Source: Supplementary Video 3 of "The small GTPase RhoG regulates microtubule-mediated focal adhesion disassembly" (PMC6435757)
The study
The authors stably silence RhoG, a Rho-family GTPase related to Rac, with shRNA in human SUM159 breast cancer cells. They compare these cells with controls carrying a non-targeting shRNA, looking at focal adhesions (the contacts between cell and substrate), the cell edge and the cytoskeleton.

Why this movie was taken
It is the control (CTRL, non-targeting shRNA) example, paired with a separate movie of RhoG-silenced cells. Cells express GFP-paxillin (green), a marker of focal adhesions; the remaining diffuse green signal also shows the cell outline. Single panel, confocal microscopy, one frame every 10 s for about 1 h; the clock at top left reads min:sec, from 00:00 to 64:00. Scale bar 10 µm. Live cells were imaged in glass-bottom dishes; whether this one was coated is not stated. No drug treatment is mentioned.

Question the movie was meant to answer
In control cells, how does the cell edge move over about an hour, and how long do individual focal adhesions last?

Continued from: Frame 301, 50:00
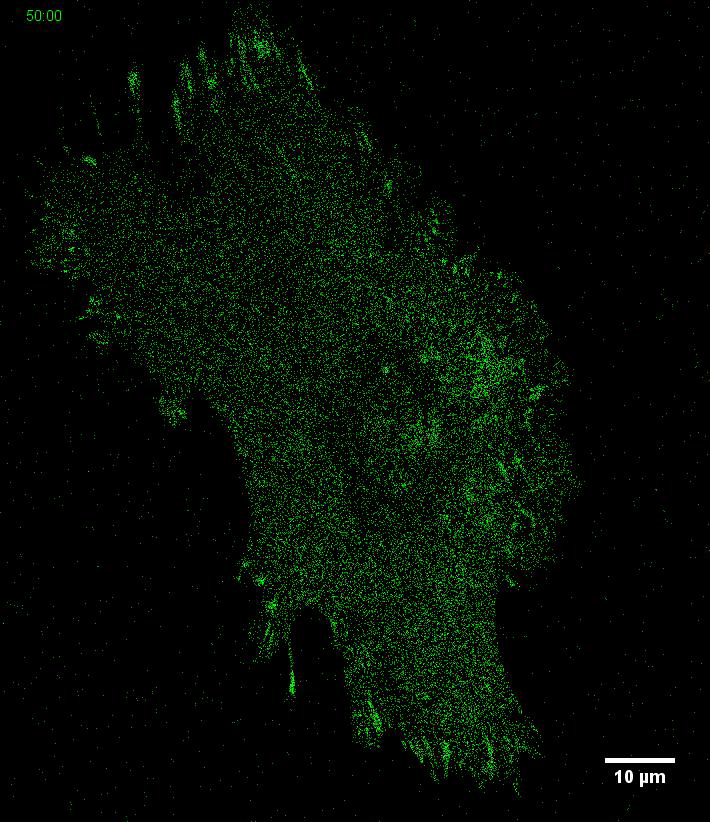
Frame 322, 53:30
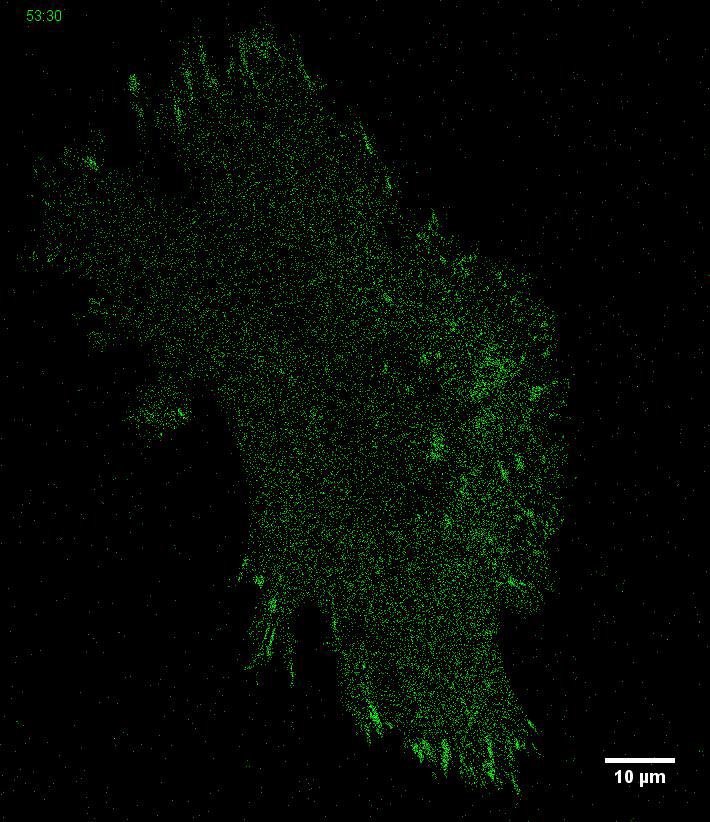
The cell consolidates its broad right front and starts a new protrusion on the left. The middle of the right margin stalls, drawing back by less than 1 µm, but its lower corner advances roughly 3–4 µm toward the lower pole. Paxillin streaks persist behind the margin, suggesting that local actin assembly now drives the corner while adhesions and contraction check the rest. The inner patch condenses by 51:40 and then holds beside the nucleus; it could be the remnant of the paxillin wave or an adhesion-rich site.

On the left flank, the short protrusion below the bulge widens and gains about 5 µm, mostly after 51:40. A distinct paxillin streak near its base is probably a new adhesion.

The thin membrane over the upper shoulder retracts to its streaks, and the upper pole loses its recent gain, so neither advance was stabilised. At the lower left, the retraction fibre's terminal paxillin dims from about 51:40, more than the cell's general fading, consistent with disassembly. Some lower-pole core adhesions now exceed 53 minutes.

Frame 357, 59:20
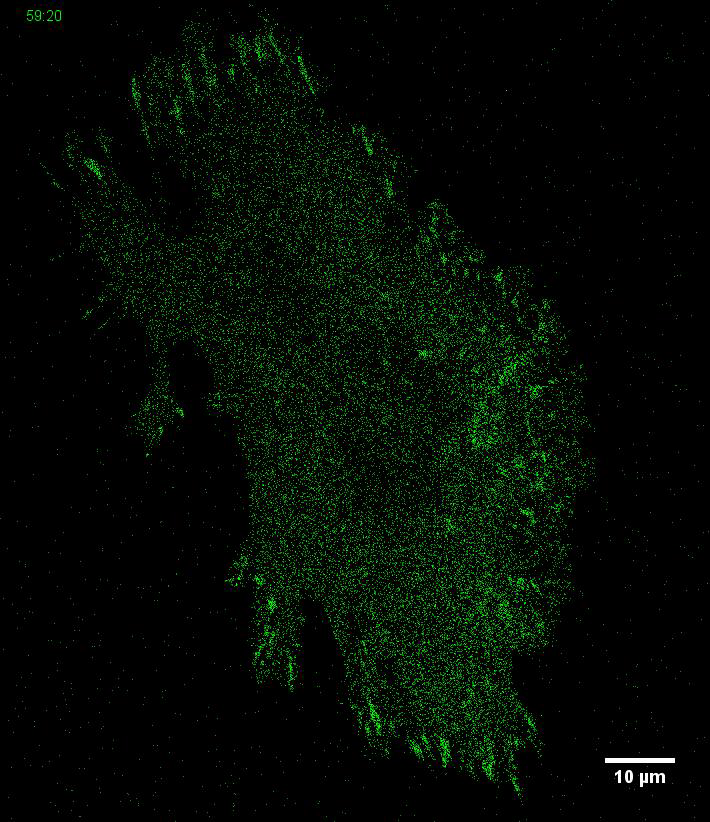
The cell drives its right front outward again while the left side is thinned by retraction. The right margin, which had paused, gains about 1–3 µm, and its lower corner advances roughly 5–6 µm toward the lower pole. Short GFP-paxillin streaks appear and fade in the band behind it, consistent with quick turnover of young adhesions under an actin-driven edge. The inner patch loosens into a hollow shape by 54:30, spreads and disperses by 58:20, which favours a remnant of the paxillin wave over adhesion.

On the left, the bulge draws in about 5 µm, leaving thin paxillin streaks outside, while its upper anchor becomes longer and brighter, as expected if load concentrates there. The short protrusion below stalls and its base narrows to a stalk by 57:20, so its gain was not stabilised.

Membrane fills in between the anchors at the upper pole's left side and around the lower-left retraction fibres, suggesting renewed protrusion along existing attachments. Some lower-pole core adhesions appear to pass 59 minutes.

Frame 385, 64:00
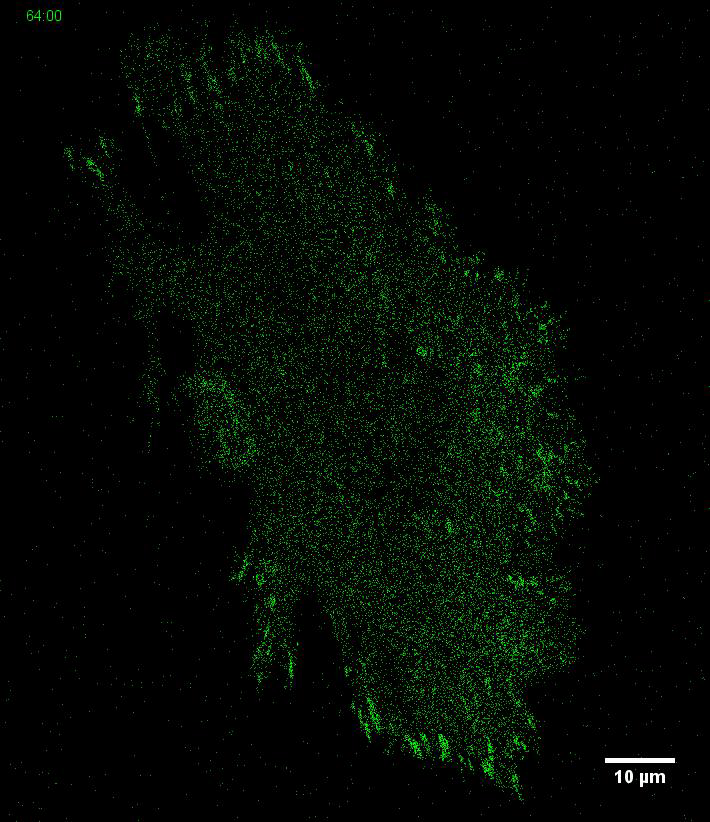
The cell ends the hour still switching protrusion between sites while its poles hold. On the left flank beside the stalk, hazy paxillin gathers from about 60:30, and the edge bulges by about 6 µm between 60:00 and 64:00. By the end the haze is a small ring with a dimmer centre, like the earlier rings at their start, so a new paxillin wave has probably formed together with a lamellipodium, driven by local actin assembly. The neighbouring stalk thins to a thread as its basal streak fades. The upper-left bulge narrows to an arm held by its tip anchor, with the edge toward the upper pole drawing in, as expected under contraction.

The upper pole's left corner spreads about 4 µm beyond older adhesions. The right front becomes two lobes: its middle draws in locally while the lower corner gains about 3 µm. The outer hazy patch disperses among short streaks, as expected for a wave remnant rather than an adhesion.

At the lower pole, one adhesion cluster can be followed through all 64 minutes with a shift under 2 µm, and a neighbour from about 06:00 onward, whereas many marginal ones lasted minutes. Paxillin exchanges rapidly within adhesions in other cells, so this measures the structure's lifetime, not the molecules'.

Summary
The cell moves its edge by pushing membrane out, probably with Rac-driven actin assembly, and pulling it in between GFP-paxillin-marked adhesions, probably with myosin. Neither actin nor myosin was labelled. Over 64 minutes both poles stayed anchored while protrusion switched between the flanks, so the cell's centre ended only about 2 µm from its start, although its spread area grew by about 16%. The right lobe advanced by 08:00, then tapered and lost a tip anchor by about 20:20. A paxillin ring appeared on the left flank by 05:00; the edge there advanced from about 10:00, was the main front by 17:10 and gained a second bulge from 25:30. From about 33:20 the right flank broadened into the main front, while the left lobe collapsed around 40:10. That right front was still broad at 64:00, although its middle drew back at times. Young adhesions appeared and faded behind advancing margins; a few stayed and lengthened. Retracting edges thinned to threads held by terminal adhesions. Hazy paxillin rings and arcs travelled through the cell at about 1 µm per minute, probably as actin waves, and several fronts formed where they met the edge.

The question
The movie answers the question partly. The edge question is answered clearly for this cell: protrusions gained several micrometres over minutes, stalled and often retracted, at changing sites (17:10, 32:40, 50:00, 64:00). Adhesion lifetimes varied widely. Many marginal adhesions lasted minutes, but the right-lobe tip anchor lasted at least 39 minutes from about 15:00. The main adhesion at that lobe's base gathered by about 10:00 and was still weakly visible at 56:00. A prominent lower-pole adhesion present at 00:00 faded at about 42–46 minutes. A neighbouring cluster spans the whole movie, shifting by less than 2 µm, so replacement at the same site is possible and lifetimes cut off by the movie are minimums. Fading and noise hinder tracking. One control cell cannot show what RhoG does.

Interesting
1. Travelling paxillin waves precede flank protrusions. The left ring (05:00) preceded the edge advance there at 10:00, its arc met the flank where the 25:30 bulge arose, and a second ring (29:00) preceded the right bulge at 33:20. A third appeared with a bulge after 60:00. The first wave crossed the nuclear region and both rings' fronts came close to the edge, whereas dorsal ruffles usually avoid the nucleus (PMC4289068) and turn back before the edge (PMC5481797). Ventral actin waves carry paxillin at a similar speed (PMC3206032), so they are the better guess. Confidence is moderate for the association, low to moderate for a ventral wave and low for the cause. Test: image actin, integrin and a Rac biosensor at the ventral and dorsal membranes, then activate Rac locally with light.

2. The right-lobe tip anchor slid inward about 5–6 µm between 31:30 and 39:30, then held as the new front merged with it and membrane passed it by 45:00. Grip may depend on whether the edge is contracting or protruding. Confidence is moderate, since assembly at one end could mimic sliding. Test: combine traction microscopy with photoactivatable paxillin and mild myosin inhibition.

3. Adhesions left on retraction fibres may guide reprotrusion. Membrane refilled around lower-left fibres by 59:20 and beside an old upper-left anchor by 64:00. Confidence is low, as chance overlap is possible. Test: sever fibres with a laser and compare where protrusions return.

